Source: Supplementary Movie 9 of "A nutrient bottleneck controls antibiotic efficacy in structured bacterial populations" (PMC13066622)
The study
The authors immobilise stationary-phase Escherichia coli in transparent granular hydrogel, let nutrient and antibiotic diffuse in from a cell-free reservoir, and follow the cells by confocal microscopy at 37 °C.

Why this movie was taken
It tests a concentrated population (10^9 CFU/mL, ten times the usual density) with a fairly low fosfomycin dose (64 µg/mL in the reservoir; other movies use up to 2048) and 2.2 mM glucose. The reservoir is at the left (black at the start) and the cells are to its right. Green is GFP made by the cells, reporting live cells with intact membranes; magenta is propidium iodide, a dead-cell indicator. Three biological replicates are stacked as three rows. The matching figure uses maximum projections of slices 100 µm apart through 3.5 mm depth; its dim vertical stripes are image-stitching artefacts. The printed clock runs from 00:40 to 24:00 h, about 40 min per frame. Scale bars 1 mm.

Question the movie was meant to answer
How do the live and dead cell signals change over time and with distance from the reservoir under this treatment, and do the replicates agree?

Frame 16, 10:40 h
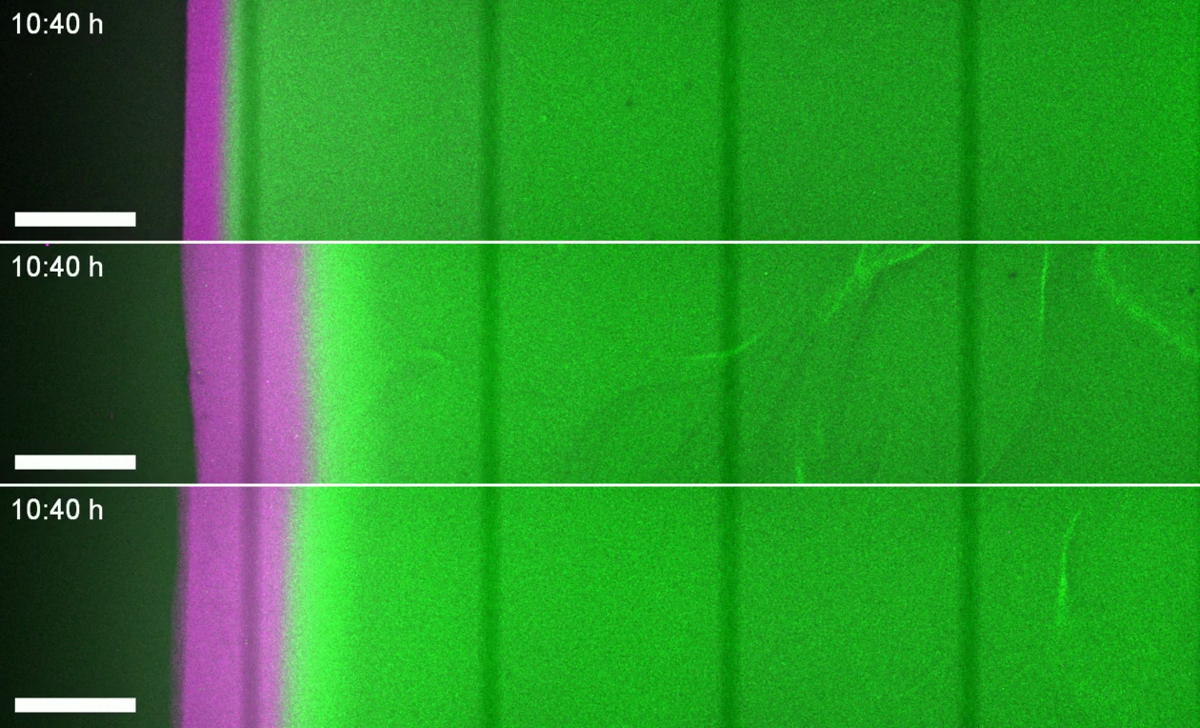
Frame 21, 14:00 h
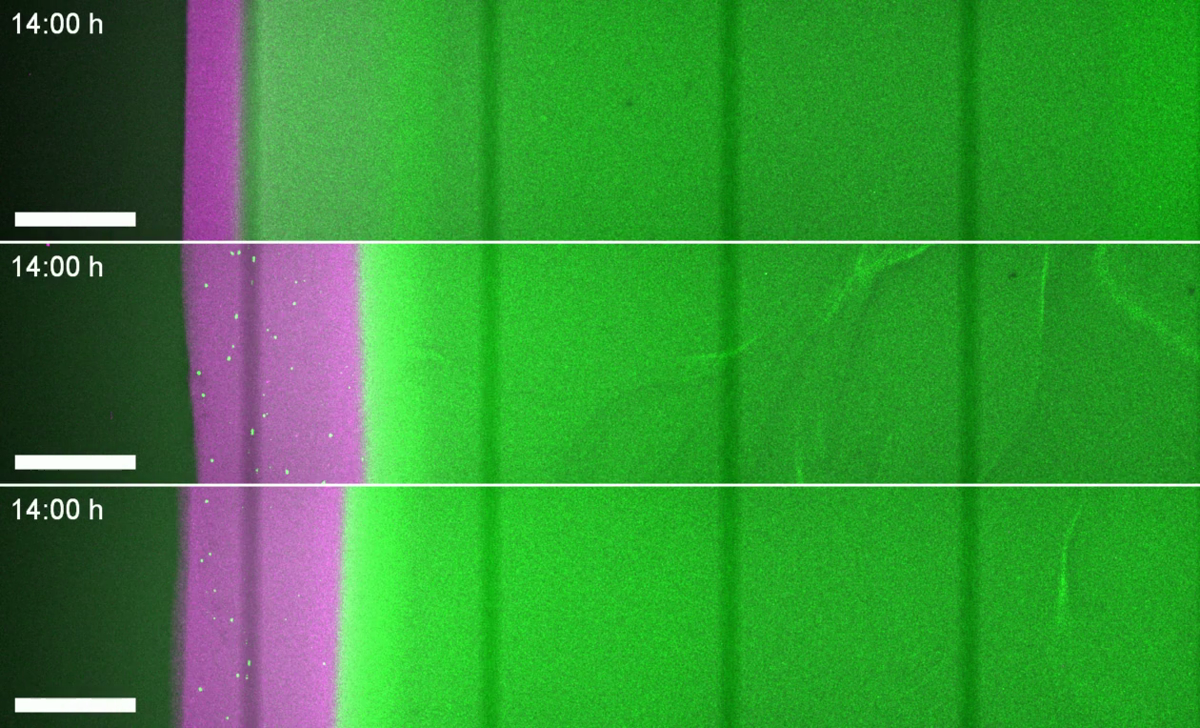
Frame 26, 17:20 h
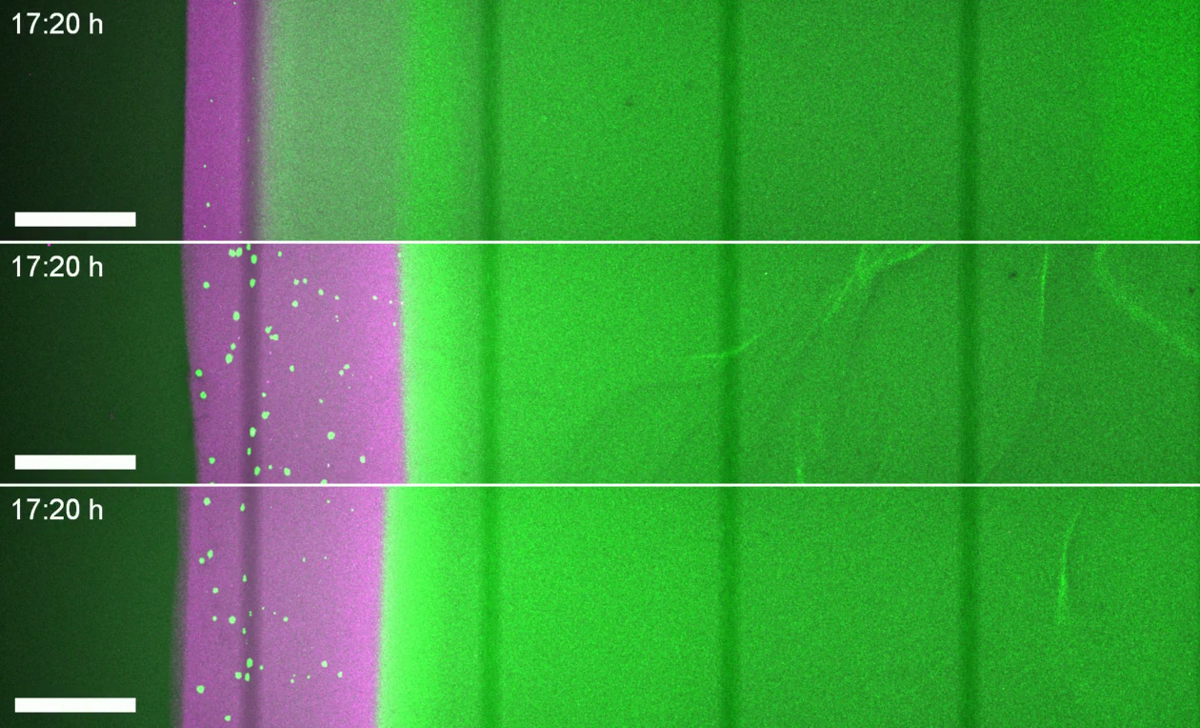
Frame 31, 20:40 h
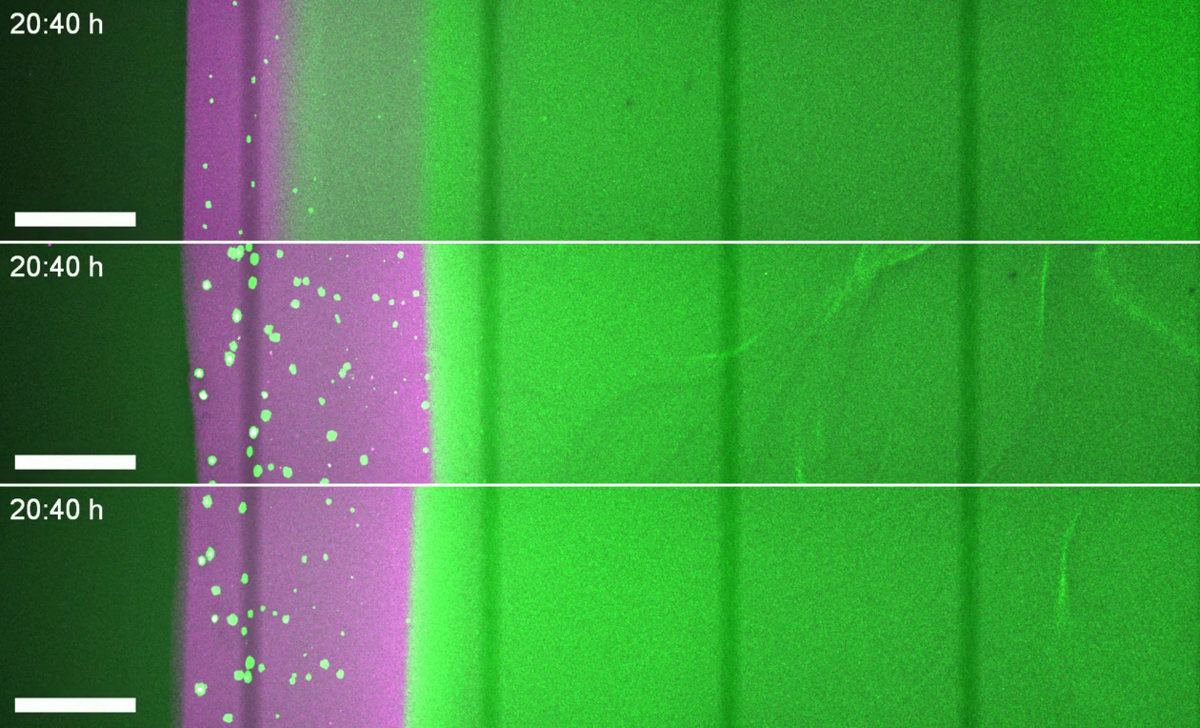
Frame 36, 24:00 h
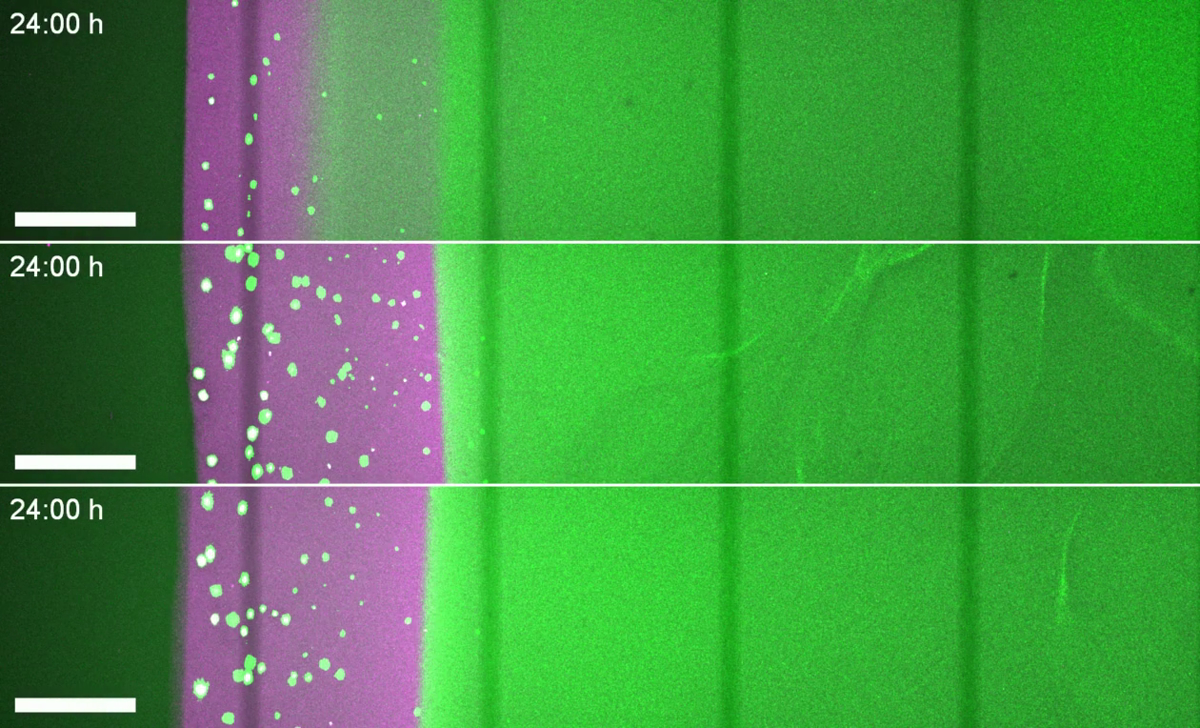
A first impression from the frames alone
Rare survivors grow into colonies inside the killed zone while fosfomycin is presumably still present. Seen: isolated GFP points appear among propidium iodide-positive cells from about 11:20-12:00 and expand in place until 24:00, reaching about 0.1 mm across. The earliest and largest lie near the reservoir, and the front passes others that are already visible. Known: loss of GlpT/UhpT uptake or of its regulators is a common route to fosfomycin resistance, and dense populations hold more such variants. Inference: death of sensitive competitors frees glucose, so killing itself selects and feeds resistant clones. A dense population would then not be sterilised even where killing looks complete. Tolerant cells that recover are the main alternative.

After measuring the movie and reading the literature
Resistant colonies regrow behind the fosfomycin killing front
After fosfomycin kills most of a dense E. coli population near the drug source, about three cells per million grow into green colonies among the dead, as the source paper itself reports, and that frequency is close to the one it measured on plates.

No one has recovered, re-tested or sequenced these colonies, so resistance is inferred, not shown, and the authors leave its basis open.

The observation is right. In 3 of 3 replicates the zone behind the killing front begins without green points and then fills with foci that grow where they stand, first detected at 11.3, 12.0 and 15.3 h. By 24 h there are 17, 56 and 37 inside the killed zone, typically 70-90 µm across. A minority are visible before the front reaches them, in reps 1 and 2 but 0 of 34 in rep 3.

The same colonies occur in 3 of 3 replicates at tenfold lower density (S7) and at lower dose (S8), and in 0 of 3 at 2048 µg/mL with equal glucose (S4). That zero is modest evidence, because S4 samples three slices.

The first reader proposed comparing colony number with plated frequency; Fig. S15 allows it. Colonies per starting cell are 3.0x10^-6 here, 6.5x10^-6 in S7 and 2.4x10^-5 in S8. Plating gave about 7x10^-6 at 64 µg/mL, 4x10^-5 at 16 and none from 128 upward. That is what pre-existing less-susceptible cells would give. It is approximate: inocula are nominal, and in S7 and S8 frequency rises with distance, as a falling local dose would cause.

Density adds no more than inoculum. Over the same first 2.08 mm there are 108 colonies here and 14 in S7, 7.7-fold for a nominal 10-fold. The whole-field twofold deficit is thus mostly a distance effect, though 14 colonies is few.

Tolerant cells waking after drug loss are unlikely, as the authors measured no loss of potency. Back-calculation also puts founders' growth within the exposure, but it needs 0.75-0.84/h while I measured 0.56-0.59/h, so I give it little weight. That killing itself feeds the clones is plausible and untested. Transporter loss is a known route and untested here.

Novelty is low. The movie was made to show this: the paper has a section on it, Fig. 5C is this condition, Fig. 6B draws it, and text and reviewer replies contrast it with persisters. Heteroresistant regrowth and inner colonies under fosfomycin are also in print. Left over is a count that supports the published reading.

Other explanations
(a) Tolerant or persister cells resuming when drug falls: about 7 %. For: no colony MIC; back-calculation is soft. Against: no measured potency loss, frequencies track growth on drug plates at two doses.
(b) Transient phenotypic versus stable genetic resistance: both lie inside the favoured explanation; neither movie nor plating separates them.
(c) Mutations arising during exposure as main source: about 5 %. Against: early founders, and frequency near that of the starting culture.
(d) Local refuges (drug-poor pockets): about 2 %. Against: 9 of 9 replicates at 16-64 µg/mL, dose dependence. The rise with distance in S7/S8 does mean local dose matters.
(e) Imaging artefact: below 1 %. Against: absent early, smooth growth in place, repeats in S7 and S8.
(f) Death of neighbours required for growth: not established. 14 of about 77 tracked colonies in reps 1 and 2, but 0 of 34 in rep 3, were seen before or beyond the PI front; projection through depth could mix dead and live layers.

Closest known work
PMC13066622 (source, opened in passages): nearest. Same movie, same observation, same resistant-regrowth reading and persister contrast. What is left as new is only a count: colony frequency per starting cell against their plated frequency, and its scaling with inoculum at matched distance.
PMC12993851 (opened in passages): E. coli regrowth after initial fosfomycin killing in metabolic knockdowns, with population analysis and a resistance mutation; liquid culture, no spatial structure. Restates GlpT/UhpT, cyaA and ptsI routes.
PMC11840249 (opened in passages): fosfomycin-resistant inner colonies inside disk zones, raised MIC, linked to heteroresistance; Klebsiella on agar, no live/dead imaging.
PMC9093743 (opened in passages): nutrient gradients and drug response in microcolonies of a tetracycline-resistant E. coli strain; not rare survivors.
PMC11104777, PMC7607045, PMC11963563 (abstracts only): ampicillin persistence in a structured mutualism; chromosomal fosfomycin resistance mutations.

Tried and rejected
Artefact: rejected. High-dose movies as a strong zero: downgraded. Density enriching resistance per cell: rejected. Lower per-cell yield at high density: seen in whole-field counts, mostly gone at matched distance. Distance-onset order as a general rule: not held in S7. Growth-rate gradient with distance: inconsistent (rho 0.53, -0.19, -0.12). PI in white colony cores: display saturated. Checks gave no output and were redone.

